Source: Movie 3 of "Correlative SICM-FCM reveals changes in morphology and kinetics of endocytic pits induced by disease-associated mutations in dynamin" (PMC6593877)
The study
The authors combine scanning ion conductance microscopy (a glass nanopipette scans the live cell surface without touching it, giving a height map) with confocal fluorescence recorded at the pipette tip. They ask how dynamin 2 (DNM2) mutations linked to centronuclear myopathy affect single endocytic pits, in Cos-7 cells and patient skin fibroblasts.

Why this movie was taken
It is one of the mutant cases in Cos-7 cells, to be compared with cells given wild-type DNM2-GFP. The live Cos-7 cell (monkey line) was transiently transfected with DNM2-R522H-GFP; the mutation lies in the PH (phosphoinositide-binding) domain. Left panel: surface height in grey, darker is lower, so a pit in the membrane appears as a dark spot. Right panel: GFP fluorescence (green) of mutant dynamin from the same area, recorded simultaneously. Imaging was at about 28°C. Frame interval and scale are not given for the movie; many file frames are repeats.

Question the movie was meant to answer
How do the shape and depth of a membrane pit change over time in a cell expressing this mutant dynamin, and when and where does the dynamin signal appear relative to the pit?

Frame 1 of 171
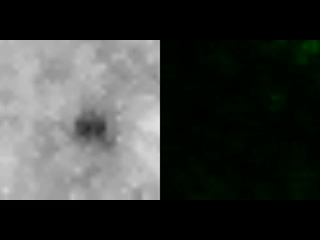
The plasma membrane of this Cos-7 cell already carries an open pit, probably a clathrin-coated one, although no coat marker is shown and a caveola or another invagination can't be excluded. In clathrin-mediated endocytosis, as known from other work, adaptors and clathrin bend a membrane patch inward, and in Cos-7 cells such pits last roughly 40 to 330 s. Tagged wild-type dynamin 2 starts to gather there even before the membrane sinks, then peaks as the pit closes (PMC5953504). At the neck its PH domain binds PI(4,5)P2, its stalks assemble into a helix and GTP hydrolysis constricts the membrane until the vesicle separates. R522H alters the PH domain, so the movie probes whether mutant dynamin still arrives on time and whether the pit still closes normally.

At the start the pit is well sunk below an otherwise gently uneven surface, so its initiation was missed. Its floor has two deeper spots and a shallower extension on one side, which could mean two adjoining pits or an irregular single opening; the coarse scan cannot settle this. DNM2-R522H-GFP is not detectably concentrated at the pit; only a faint cluster a short distance away and a stronger one at the field's edge stand out. The pit has therefore invaginated without a visible mutant dynamin burst, though untagged endogenous dynamin 2 would be invisible here.

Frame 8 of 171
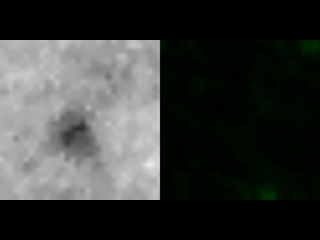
The pit stays open and its mouth widens rather than narrowing toward closure. A broad, shallower skirt now surrounds a crooked, trench-like deep zone, and this floor remains about as dark as before, so the pit has spread without clearly deepening or filling in. The two deep spots gave way to one and then to this trench, which favours a single irregular, remodelling opening over two stable neighbouring pits. Its centre also shifts a little, probably from uneven reshaping or drift of the cell surface.

DNM2-R522H-GFP still shows no detectable concentration at the pit. The faint cluster nearby has faded into background, while another has appeared at a different edge of the field, so the mutant can gather elsewhere in this cell. One guess is that the pit has not yet formed the narrow neck that assembles dynamin; delayed recruitment of the mutant is another. Neither can be separated yet, and scanning between pixels may exaggerate the trench's jagged outline.

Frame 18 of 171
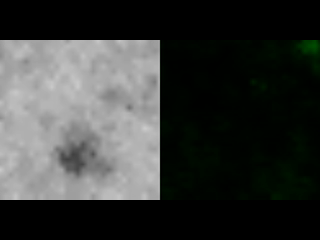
The pit deepens briefly and then becomes shallower, without closing. Its trench-like floor first gathers into one compact, deeper centre, then spreads sideways, and is now a paler, patchy depression with a shallow skirt and a small separate low spot beside it. If the grey scale is constant between scans, this loss of depth without a narrowing mouth looks more like a pit slackening or remodelling than the neck constriction that precedes scission. Early closure by membrane filling in remains possible, and only later scans can tell.

DNM2-R522H-GFP shows no detectable rise at the pit during either the deepening or the shallowing, so neither change is accompanied by a visible burst of the mutant. The pit now sits farther from the cluster at the corner of the field, which has brightened, while the opposite edge cluster has nearly gone. Since faint surface dips appear to have shifted the same way as the pit, drift probably explains part of these edge changes, rather than dynamin assembly or loss alone.

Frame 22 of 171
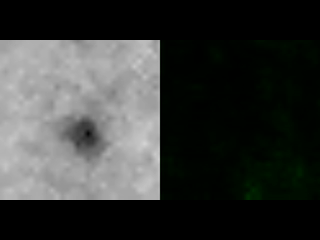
The pit has not closed. It is deep again and gathered into one more compact hollow, with a small, very deep point inside a shallower, lopsided skirt. This argues against the earlier possibility that the shallowing was membrane filling in before scission, and fits a pit that fluctuates in depth without completing internalisation. The deepest point is only about a scan pixel wide, so its exact depth is uncertain. The hollow has also shifted by about half its own width. Drift or lopsided reshaping could explain this, but a new pit opening beside the collapsing one cannot be excluded.

DNM2-R522H-GFP still shows no detectable concentration at the pit, so this renewed deepening also proceeds without a visible mutant burst. Curvature-generating coat or actin may be driving it, though neither is labelled. The corner cluster has gone and a weak one now lies at the edge nearest the pit's former position, consistent with drift carrying clusters out of and into view, though local turnover is possible.

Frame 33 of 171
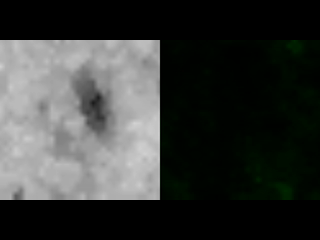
The pit remains open and keeps remodelling. Its compact hollow first loses its very deep point and breaks into a smaller core with shallow satellite dips. It then spreads into a broad, angular basin and ends as a long trench with deep spots strung along it. Mouth and floor lengthen together, so this is the opposite of a neck constricting. Uneven tension or actin pulling could stretch the opening, as could merging with neighbouring dips. The surrounding surface texture is also somewhat drawn out along the trench's direction in the last two scans, so movement of the cell during a scan may exaggerate the lengthening.

The trench now lies roughly two thirds of a pit's width from the earlier hollow. Drift is a likely part of this, but the surface texture does not match well enough across the last step to settle how much. Small dips nearby and at the field's edge may be new invaginations or surface brought in by drift.

DNM2-R522H-GFP still shows no detectable concentration at the pit. Its faint clusters appear and fade away from the pit and do not follow its displacement, so drift alone does not easily explain them; local mutant turnover, or vesicles moving beneath the membrane, probably contributes.

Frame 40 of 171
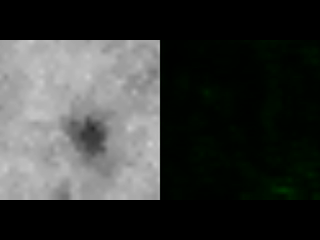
The pit draws its stretched trench back into a compact hollow but does not close. The hollow is first deep and fairly even-floored, with a shallow shelf on one flank. It then becomes rounder and slightly shallower, keeping one small deep point, while the skirt becomes prominent on the opposite flank. Such quick reversal suggests the elongation was a transient deformation, perhaps from uneven cortical or membrane tension or from movement during the scan, and weakens the idea that neighbouring dips had merged permanently. Compaction could resemble early neck formation, but the broad skirt remains and the floor rises again, so nothing here shows progress to scission.

The pit has shifted back by about two thirds of its width, and in the first step the surface around it moves by nearly the same amount, so most of that step is drift of the cell surface. The small side dips have flattened. DNM2-R522H-GFP remains undetectable at the pit. Its signal near one corner weakens and then brightens close to its former position without following the surface, while a faint new spot lies well away from the opening. These clusters therefore probably turn over, or sit on structures below the membrane that do not move with it.

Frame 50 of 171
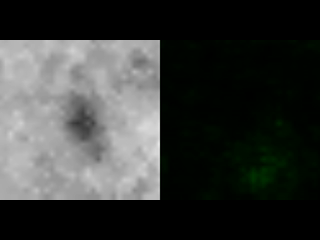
The pit stays open and goes through another cycle of slackening and deepening. Its floor first becomes shallower and patchy, then sinks again around a small deep point, and finally draws out into a deep core with a shallower tail on one side. Since it still lacks a narrowing mouth and has not filled in, this looks like fluctuation, probably under changing membrane tension or actin force, rather than progress toward scission.

DNM2-R522H-GFP now forms a broader, diffuse patch just beyond the tail. It is closer to the opening than most earlier clusters but still off the deep core. The patch keeps roughly the same separation from the pit throughout, and in the last step pit, patch and a neighbouring dip shift in broadly the same direction. Shared drift therefore explains more of the cluster movement than I allowed earlier. The spreading may be mutant gathering on nearby membrane or on structures below it; it is not yet recruitment to this pit.

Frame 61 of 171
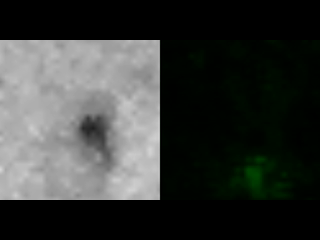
The pit stays open but its deep core tightens, then spreads again, and mutant dynamin now gathers more strongly at its flank. The core first shrinks to a small hollow beside a broad, shallow skirt. It remains narrow with a dark centre, then becomes wide and deep with a tail along one side. Such tightening could be an attempt at constriction, but the rebound shows that it did not end in closure.

DNM2-R522H-GFP first extends from its patch onto the skirt, brightens across a broader area reaching the tail, then condenses into a stronger spot just beyond the core. The changing separation weakens my previous account of patch and pit moving together. This is the closest association so far, and probably reflects mutant assembling on the pit's shallow margin or on structures beneath it. With the signal still off-centre, a productive neck collar is not shown; a small misalignment between channels could also contribute.

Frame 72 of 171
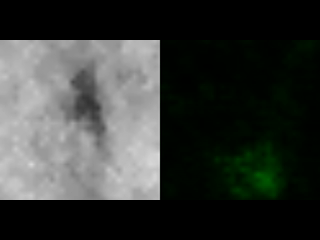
The pit does not close even when mutant dynamin comes right up against it. Its core first compacts to a deep hollow with a shallow shelf on the side away from the GFP. The floor then spreads, the shelf breaks into patchy low ground, and finally core and shelf form one long trench that is slightly shallower than the earlier core. Such lengthening could reflect stretching by uneven cortical tension or actin pulling, or fusion with an adjoining dip, rather than neck constriction. The surrounding surface texture is drawn out the same way in the last scan, so movement during the scan may contribute.

DNM2-R522H-GFP is broad and touches the pit's margin while the core is compact, dims as the floor spreads, then brightens again as the trench forms. The patch stays roughly in place while the deep core moves away, so only the trench's tail now reaches its edge. The surface around the pit moves the same way in the last step, by about half as much, so drift accounts for part of the pit's displacement. The patch does not follow, although it is cut by the field's edge, which hides some of its movement. The mutant may therefore occupy neighbouring membrane or structures beneath it that are not fixed to this pit, with exchange changing its brightness, although focus could contribute.

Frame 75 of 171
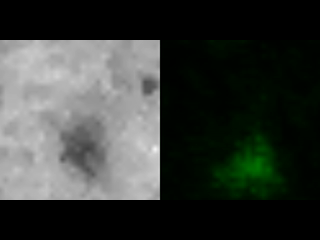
Mutant dynamin now lies over the pit itself, its signal above the deep floor rising several-fold in a single step. The original deep site has flattened almost back to surface level, and a broad, somewhat shallower pit lies where the trench's tail reached toward the mutant. The opening may have relaxed at one end and sunk at the other, the old pit may have collapsed or closed while a new one opened beside it, or the cell surface may have jumped. These scans cannot separate the three: the surface texture matches poorly across this step, and the patch, cut off by the field's edge in the previous scan, is a poor guide to drift.

DNM2-R522H-GFP is more compact and overlaps much of the pit, its brightest part lying just off the deepest floor. This revises my last note: the mutant may be associated with this invagination after all. The wide, ragged opening still shows no constricted neck, so assembly there is probably not productive scission.

A small, steep-sided hollow near the field's edge, without detectable mutant, lies where shallower low ground has been seen beside the pit before. It is more likely a neighbouring dip that has deepened than a wholly new pit, though it spans only a few scan pixels.

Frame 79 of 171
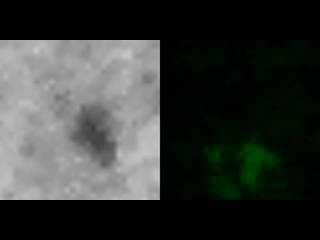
The pit stays open as mutant dynamin loosens its association with it. Its ragged basin becomes a more continuous, elongated trench with less skirt and a similarly deep floor, so the fall in mutant signal over it, to well under half, is not accompanied by closure or clear shallowing. The opening now lies about where it lay before the long trench formed, judged against the surface texture, which favours one displaced and reshaped pit over an old pit replaced by a new one. The broad DNM2-R522H-GFP patch dims and splits into a curved main cluster and weaker pieces to one side. The main cluster now overlaps mainly the trench's lower end, while the deepest floor has moved away from it. This weakens my last suggestion that the mutant was associated with this invagination as a whole. It may sit on adjoining membrane or structures beneath, partly dispersing or moving out of focus, with nothing resembling a compact neck collar.

The small hollow near the field's edge has almost flattened, leaving a faint dip like the low ground seen there earlier. Its brief deepening probably relaxed without detectable mutant, but a transient scan error is also possible.

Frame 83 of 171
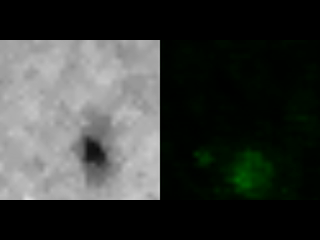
The pit sinks sharply and gathers its floor into one compact, steep-sided core, while both ends of the former trench rise into a shallow skirt. Unlike the earlier single-pixel deep points, this core spans several scan pixels, so real deepening is more likely than a scan error, provided the grey scale is constant. Coat-driven bending or inward actin pulling could do this, though neither is labelled.

DNM2-R522H-GFP draws together again into a rounder, broad patch covering the lower part of the core and the adjoining skirt, with its brightest spot still outside the core. A smaller cluster stays separate to one side. The loosening I described last time was therefore temporary, and the mutant may be linked to this pit after all. Deepening with mutant alongside could precede scission, but the mouth is still open and the signal is wider than the core and off-centre, so a constricting neck collar is not shown. Earlier deepening without detectable mutant also warns against assuming it drives this one.

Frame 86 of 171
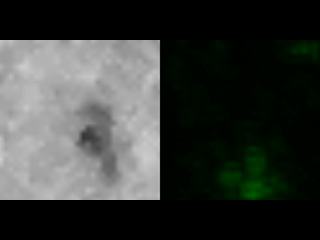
The pit loses much of its new depth without closing. Its steep core rises to a paler, uneven hollow, while shallow membrane sinks or spreads into a curved skirt on the far side and a narrow tail toward the mutant. A neck pinching off should narrow the mouth and leave little depression. This broad footprint instead suggests that the deepening relaxed, perhaps as inward actin force or coat-driven bending weakened, though partial internalisation from a compound pit can't be excluded.

DNM2-R522H-GFP breaks from its rounded patch into several dimmer pieces as the core becomes shallower. One piece reaches the core's lower margin and the start of the tail, but the brightest lies beyond the pit, and the core has shifted away from it. Partial disassembly or dispersal of the mutant probably accompanies the relaxation, but the order within this interval is unresolved and neither need cause the other. The deepening alongside mutant I described last time did not lead to visible closure. A separate cluster appears in a distant corner, without a pit there.

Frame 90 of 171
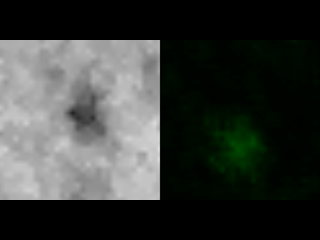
The pit stays open and partly regains its depth. Its uneven hollow becomes a broader low floor with two tiny deeper points at its margins, and the tail shortens into a shallow flank. The relaxation I described last time was therefore only partial and reversible. The mouth is still wide and skirted, which fits continued fluctuation under changing cortical or actin force better than neck constriction, although the tiny deep points are near the scan's limit.

DNM2-R522H-GFP pieces give way to one diffuse patch, broader but no brighter than the brightest piece before. The patch covers the flank nearest it and only faintly reaches the core. Pit and mutant shift in the same direction, and the distant corner cluster disappears as if carried out of view, so shared drift probably explains much of the movement. The brightest mutant signal nevertheless lies closer to the core than before, suggesting some redistribution on neighbouring membrane or structures beneath it, without a compact neck collar.

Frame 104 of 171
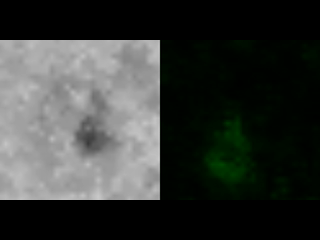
The pit goes through two rounds of deepening and relaxation without closing. Its floor sinks into a dark core within a long skirt, rises to a paler basin, sinks again into a compact core, then becomes shallow and patchy. Repeated recovery of depth suggests that inward actin force or coat-driven bending builds and fails, though neither is labelled. By the end much of the skirt has flattened, leaving a smaller hollow and a nearly separate tail on the side away from most of the mutant. This reduced footprint could be early closure, but earlier shallow phases reversed.

DNM2-R522H-GFP changes from a broad patch to a ragged streak, then a rounder patch, and finally a cluster with an arm along the pit's flank. No consistent brightening accompanies either deepening. In the last step the hollow moves toward the main cluster, which stays nearly in place, so shared drift, which I favoured last time, cannot explain this approach. The mutant now partly overlaps the hollow but remains brightest beyond it, suggesting association with adjoining membrane rather than a neck collar.

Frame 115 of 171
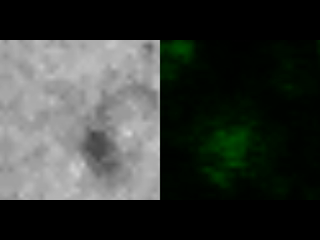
The pit spreads again rather than closing, so the smaller footprint I read last time as possible early closure was reversible. Its mouth widens by nearly half and then draws part of the way back, while the floor stays at about the same shallow depth. The lowest ground first lies at one end above a broad shelf. A second low spot then forms along that shelf, and finally the floor gathers into one wider, even core with a shallow remnant at the far end. Membrane is thus being redistributed sideways more than pulled inward. The two hollows could be a pit transiently joined to a neighbour, or one opening pulled unevenly by cortical actin; their disappearance as separate spots favours the latter only weakly.

DNM2-R522H-GFP brightens modestly as this spreading begins, then ends alongside the core, slightly dimmer and more diffuse. Much of this approach is the pit moving level with a patch that stays nearly in place. The mutant overlaps the core's near margin but stays brightest just outside it, an offset that channel misalignment could partly explain. Mutant probably lingers on the pit's flank without forming a constricting collar. A distant corner cluster appears without a pit, and a small dip at another corner lacks clear mutant signal.

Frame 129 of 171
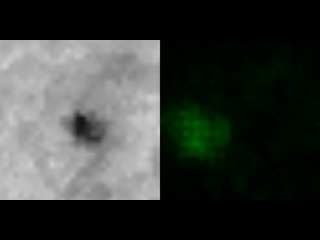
Mutant dynamin spreads over the pit itself just before the pit shrinks, then withdraws as the pit reopens and sinks steeply. The floor first deepens as an oblique trench, with DNM2-R522H-GFP brightening and broadening until a weaker local peak lies over the trench, beside the brighter main patch. Signal over the deepest floor more than doubles. The opening then shrinks to a small core in a faint skirt, losing about a third of its area, with mutant still over it though dimmer. This sequence resembles attempted constriction: mutant arrives, and the mouth narrows.

The attempt does not hold. The pit regains a broad shelf as the mutant over it fades further, and finally it plunges into a dark core with a shallower hooked arm, by which time mutant over the core is back near background. Closure and a new pit opening at the same site between scans cannot be excluded. Inward actin pulling or renewed coat bending probably drives the last plunge, which needs no visible mutant at the core.

The main patch persists throughout and ends as a rounded signal beside the core. Pit, patch and surrounding surface finally shift in broadly the same direction, so drift explains much of that step, but the separation of pit and patch changes, so constant channel misalignment cannot explain all of the offset. The lingering patch probably marks neighbouring membrane or structures below.

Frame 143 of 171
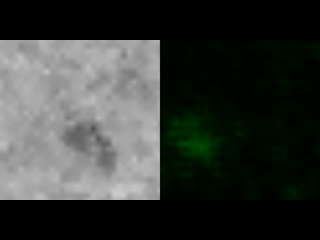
The pit relaxes, recovers and relaxes again without closing. Its steep core first rises into a shallower oblique trench, then gathers into a rounded, even-floored basin. It sinks again into a compact core with an arm pointing away from the mutant, and finally becomes two shallow lobes joined by a few tiny deeper points. The repeated return of a second lobe on that flank weakens my earlier preference for one irregular opening. Two adjoining invaginations that merge and part now look about as likely, although one basin rising in its middle would look similar.

DNM2-R522H-GFP stays broad through the first relaxation, narrows away from the basin, then reaches the renewed core's near margin with a brighter spot on that side. It dims and retreats as the core flattens. Because the first shallowing came without comparable dimming, mutant amount and depth are only loosely linked. The mutant probably binds the flank transiently; no collar-like focus or lasting closure follows.

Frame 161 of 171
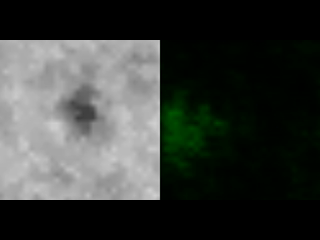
The pit recovers its depth yet again without lasting closure. The two lobes rejoin as one core, deepest roughly where they were linked. The floor next forms a ring-like hollow around a slightly raised middle, widens into a basin, and then contracts into a very dark, compact core with a small shelf. This makes one opening whose floor buckles more likely than the two merging invaginations I weighed last time. The contraction resembles attempted constriction under coat or actin force, but the core becomes shallower again with lobes at both ends.

DNM2-R522H-GFP spreads toward the pit's margin as it re-deepens, then dims and becomes more diffuse, without brightening when the core is deepest. Pit and patch finally jump together in the same direction by a similar distance, so surface or stage drift probably explains that step. Their association persists, but the mutant stays mainly beside the core, probably on flanking membrane or structures below, with no collar-like burst.

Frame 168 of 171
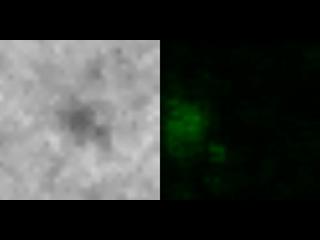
The pit slackens to one of the shallowest states of the movie, with a small footprint, but is still present at the end. Its compact core first draws out into an oblique trench that keeps deep points along its length, then rises into a paler, rounded hollow with a small second low spot on the flank away from the mutant. Its floor loses about a third of its depth over these scans, and its area falls by about a fifth. With no steep, narrow remnant, this looks more like a pit coming apart as coat or actin force relaxes than neck constriction. It had been this shallow once before and recovered, so whether it now disappears, closes or deepens again is not shown. The second low spot keeps a merging neighbour possible, as does the small dip that persists farther off from a chain of low ground beside the trench.

DNM2-R522H-GFP pulls back its arm from the pit's near margin and condenses into a brighter, rounder patch while the trench is still deep. It then broadens again, and a small separate cluster appears nearer the pit but outside it. Because the patch brightens while its arm retracts, its mutant probably sits on neighbouring membrane or structures below. This weakens the persistent association I described last time, and no collar-like burst accompanies the shallowing.

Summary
In clathrin-mediated endocytosis, as known from other work, a coat bends membrane inward. In Cos-7 cells dynamin 2 begins to gather before the membrane sinks and peaks as the pit closes (PMC5953504). Here the coat is unlabelled, so the pit's identity rests on its look. No frame interval is given, so times are frame numbers; the file holds 48 distinct scans, each repeated three or four times.

A pit is already open at frame 1, and an open depression is present in every scan to the end. It repeatedly compacts, deepens, stretches and becomes shallower (for example 18–22, 83–86, 90–104, 115–161). Beneath these swings its footprint tends to be widest in the middle of the movie (about 68–93) and to shrink and shallow afterwards, with the shallowest scans at 143 and 168. Many of its jumps, such as 86–90, 125–129 and 158–161, are shared by the surrounding surface and so are largely drift. The excursion at 72–75 is harder to judge, but by 79 the pit is back near its place at 65, so replacement by a new pit is not favoured. DNM2-R522H-GFP is undetectable at the pit through about frame 50, when it gathers nearby. It reaches the pit's margin at 54–58 and overlaps its core most at 75, 83 and 118. It then withdraws to a patch beside the pit, about one and a half pit widths away by 168.

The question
Partly answered. The pit fluctuates in depth and outline, widens modestly, then dwindles, with no clear lasting closure: compare frames 40, 79, 104 and 168. Mutant dynamin arrives only after the pit has long been open. Its signal over the core rises briefly at 75, 83 and 118, and the rise at 118 is followed by a narrower opening at 122, which then reopens. This fits defective or stalled scission and agrees with enlarged clathrin structures reported in cells expressing this mutant (PMC3214065). In the companion wild-type movie, by contrast, a pit forms, deepens and nearly flattens within nine scans, with dynamin brightest as it shallows. One cell each cannot prove the mutation is the cause; initiation was missed, and time, depth scale and endogenous dynamin are unknown.

The off-centre position of the mutant is weak evidence against a collar. Wild-type dynamin also lies about a pit's width to one side in its movie, and labelled clathrin is displaced in a companion patient-cell movie, so the two channels may be misregistered. The mutant patch is no wider than the wild-type one, so its breadth could be mostly optical blur.

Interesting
First, the pit deepens repeatedly, including before mutant is detectable nearby (22), and depth does not track the mutant signal in any consistent way. Actin or coat force may build and fail; blocking actin turnover makes Cos-7 pits open and close reversibly (PMC5953504). I am fairly sure of the fluctuations, but not of their cause. Imaging labelled clathrin and actin would test this.

Second, the mutant patch changes its bearing around the pit, from one flank at 61–86 to another by 129, and ends farther away. It could be a separate motile structure, such as an endosome, mutant on different flanking membrane, or a slow shift between pipette and laser focus. I am sure of the changed separation, not of its meaning. TIRF imaging with endosome and clathrin markers, plus repeated bead registration of the channels, would separate these.

Third, a small steep hollow near the field's edge at 75 nearly flattens by 79 without detectable mutant. Shallower low ground recurs at about that place relative to the pit (for example 50, 65, 118), so it is probably a neighbouring dip that briefly deepened. My confidence is low, because it spans few scan pixels. Faster scans in cells with endogenously tagged dynamin and a cargo marker would test it.

